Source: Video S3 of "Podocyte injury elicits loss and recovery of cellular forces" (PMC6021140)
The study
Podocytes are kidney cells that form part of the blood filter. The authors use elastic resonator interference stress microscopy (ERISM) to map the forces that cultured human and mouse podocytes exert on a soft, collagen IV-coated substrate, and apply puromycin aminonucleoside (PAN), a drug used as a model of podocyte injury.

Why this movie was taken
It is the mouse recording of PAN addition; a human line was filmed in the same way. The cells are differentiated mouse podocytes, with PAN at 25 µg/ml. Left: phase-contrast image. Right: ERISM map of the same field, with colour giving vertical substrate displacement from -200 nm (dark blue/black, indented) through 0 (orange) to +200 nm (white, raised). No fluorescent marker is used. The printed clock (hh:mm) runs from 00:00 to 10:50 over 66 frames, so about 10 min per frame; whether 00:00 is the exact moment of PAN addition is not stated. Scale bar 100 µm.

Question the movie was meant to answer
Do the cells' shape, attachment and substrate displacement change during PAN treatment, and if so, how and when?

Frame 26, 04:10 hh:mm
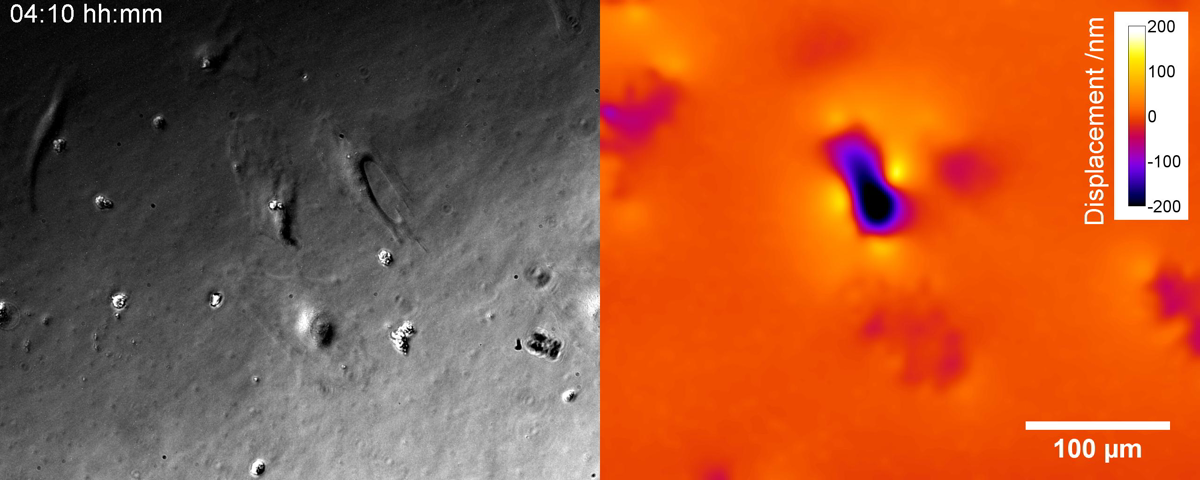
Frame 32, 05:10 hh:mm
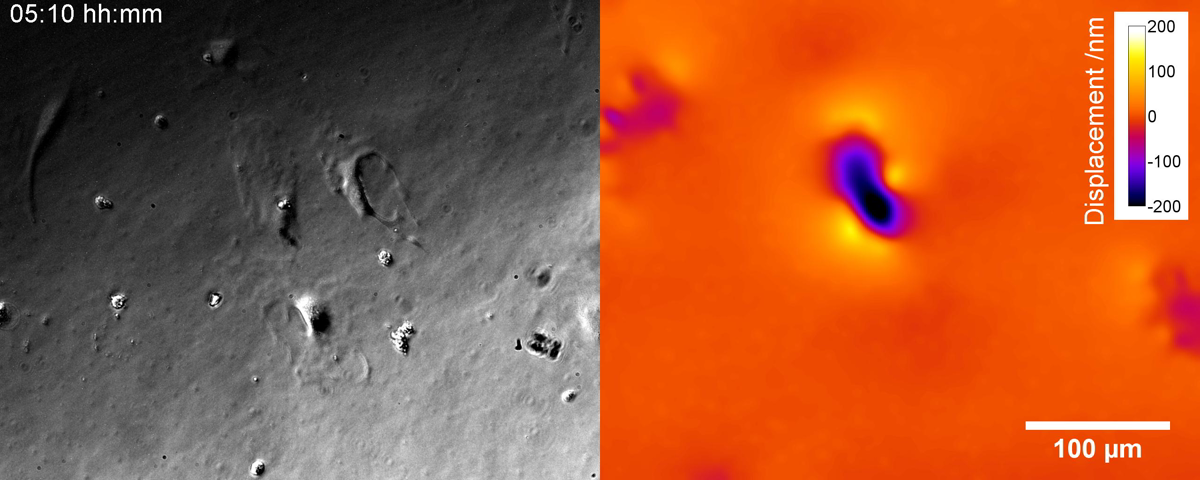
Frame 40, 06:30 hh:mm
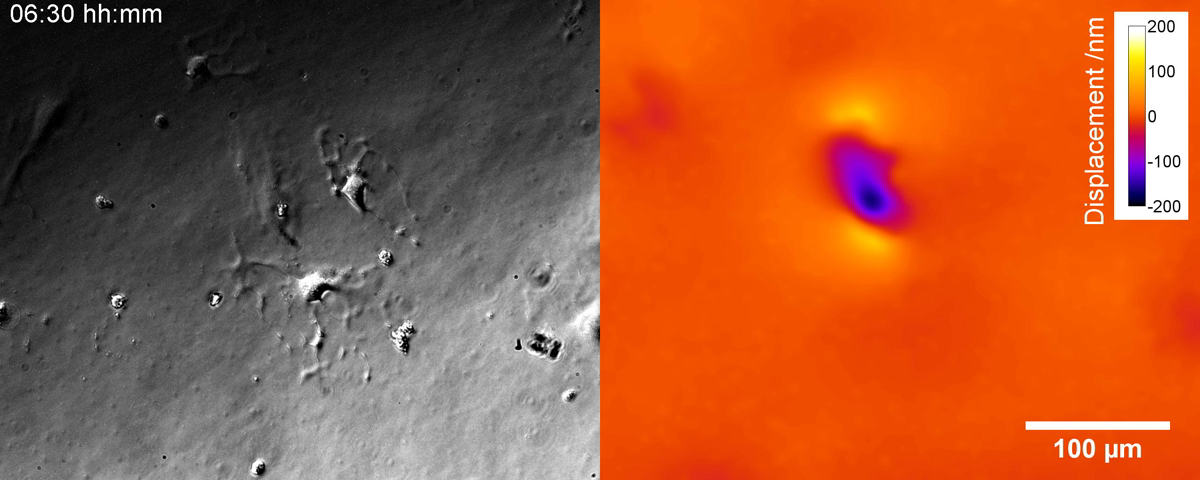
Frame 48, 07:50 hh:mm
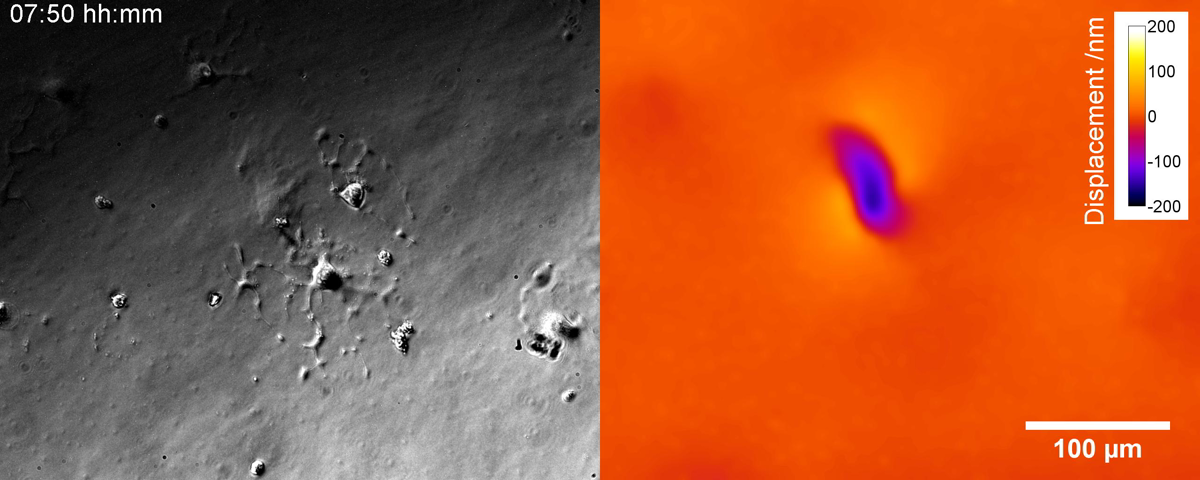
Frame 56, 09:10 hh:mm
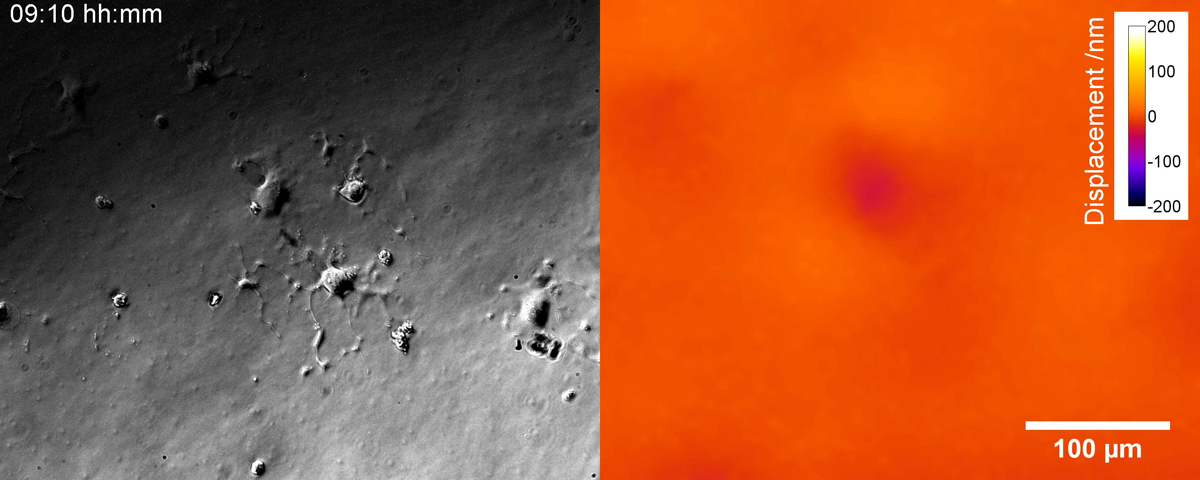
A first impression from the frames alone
Podocytes lose vertical force before their bodies collapse, while still tethered. Seen: the uppermost cell's pit fades mostly at 03:20-03:50 and its sheet draws up by about 04:50. The lower cell is nearly flat by 05:10 and arborised by 06:30. The left-edge cell is faint by 05:40-06:30 and collapses by 07:20. The central cell unloads at 07:50-08:30 and collapses after 08:30, finishing after 09:40. The same order in cells that fail hours apart suggests mechanical uncoupling is an early step of injury rather than a result of rounding. Whether adhesion or myosin tension fails first is inference. Early margin retraction shows that some shape change does come first.

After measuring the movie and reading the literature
Injured kidney cells stop pulling before they collapse
In all six mouse kidney podocytes watched under the injury drug PAN, the dent each cell makes in its soft support faded before the cell finished shrivelling onto thin strands, an order already readable from the source paper's own force and area curves; why it happens is untested.

What cannot be tested comes first. No movie without PAN is supplied and no actin, myosin or adhesion marker is filmed, so neither the drug's causal role nor the mechanism is shown here.

Podocytes pull on their support at their edges and press it down beneath the body. The question is whether PAN-injured cells stop pulling because they round up, or before.

I converted the map to nanometres and summed the dent under each cell. Volume last exceeds a tenth of its peak at 3:40 (uppermost), 4:00 (lower), 4:10 (right-hand), 5:50 (right-edge), 6:10 (left-edge) and 8:30 (central). In 6 of 6 cells collapse into a compact body on strands is completed later. An empty region stays flat.

The onset is less tidy. Only the lower and right-edge cells show a clear gap between force loss and the first gathering of the body. In the uppermost, left-edge and central cells the two overlap. In the right-hand cell a window opens in the sheet at 3:10-3:30, before force falls, and the lower cell's tail shortens early. My shape times are by eye.

The first reader's own test was half-loss of force against half-loss of area. The source paper's curves for this movie supply it: half-force precedes half-area in 4 of 4 cells, by about 1.1-2.4 h (read by eye). The same curves show area already down 12-30% at half force, mostly in the first hour or so, while force rises or holds. So force loss precedes the final collapse, not every shape change.

The one human cell agrees: volume drops from 1161 to 79 µm3 between 6 and 8 h while it is still spread, then it retracts briefly and respreads. Force loss there needs no rounding and does not lead to it.

The likeliest reading is failure of the actin system that loads the adhesions, since fixed cells in the paper keep reduced vinculin spots with largely impaired actin. Adhesion slippage under load is a live rival.

This is not new. The paper says force and attachment are "separable phenotypes" and plots both curves in fig. S7. Fibroblasts damaged by light also relax before they change shape (PMC4686977). What remains is a table of lags and the exception. Many PAN and vehicle cells, with area and force measured together and live paxillin and myosin reporters, would decide cause.

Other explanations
1. Adhesion failure first, with residual tension then pulling the body in: about 25%. For: force rises first, bodies contract onto strands. Against: tethers persist, vinculin spots remain in fig. S6. Not separable from label-free images.
2. Shape change drives force loss: about 12% as the general rule. For: right-hand cell, early area drop in 4 of 4 traces, phase may miss early thinning. Against: half-area lags half-force in 4 of 4; the S1 cell is spread when force is lost.
3. Imaging or display artefact: under 3%. Empty box and median constant, cells fail hours apart, paper's curves agree.
4. Light, handling or ageing rather than PAN: not testable in the movies. The paper reports force varying by only about 15% (human) and 20% (mouse) without or before PAN.
5. Generic death sequence: possible for single cells; the paper reports force recovery after washout in four of six mouse cells and death in two.

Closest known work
PMC6021140 (source, opened): same cells and measurement, plots both curves. Left as new: only lag times, per-cell shape order and the right-hand cell's exception.
PMC4686977 (opened): light-stressed fibroblasts relax force at once, visible shape change follows only 15-30 min later. Same principle; other insult, cell and time scale.
PMC12159891 (opened at passages): ERISM in mouse podocytes; nephrin links force transmission to adhesion. No PAN time course in the passages read.
PMC5152842 (abstract only): glomeruli soften on actin or myosin inhibition.
PMC9296604 (abstract only): puromycin, adhesion loss and cytoskeletal change in human podocytes; no force seen.

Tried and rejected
Phase texture as a shape measure: usable for two of five cells; in the left-edge cell it falls instead of rising. Automatic area in S1: fails in several frames, including 6 h and 6.5 h, where outlines jump to about 13,000-72,000 µm2; only sensible frames used, and the depth clips at -1000 nm. My own earlier statement of a 0.5-2 h lag before collapse in every cell: dropped, because onset overlaps in three cells and is reversed in one. Single clean order in all cells: rejected. Clipping or drift as the cause: rejected.

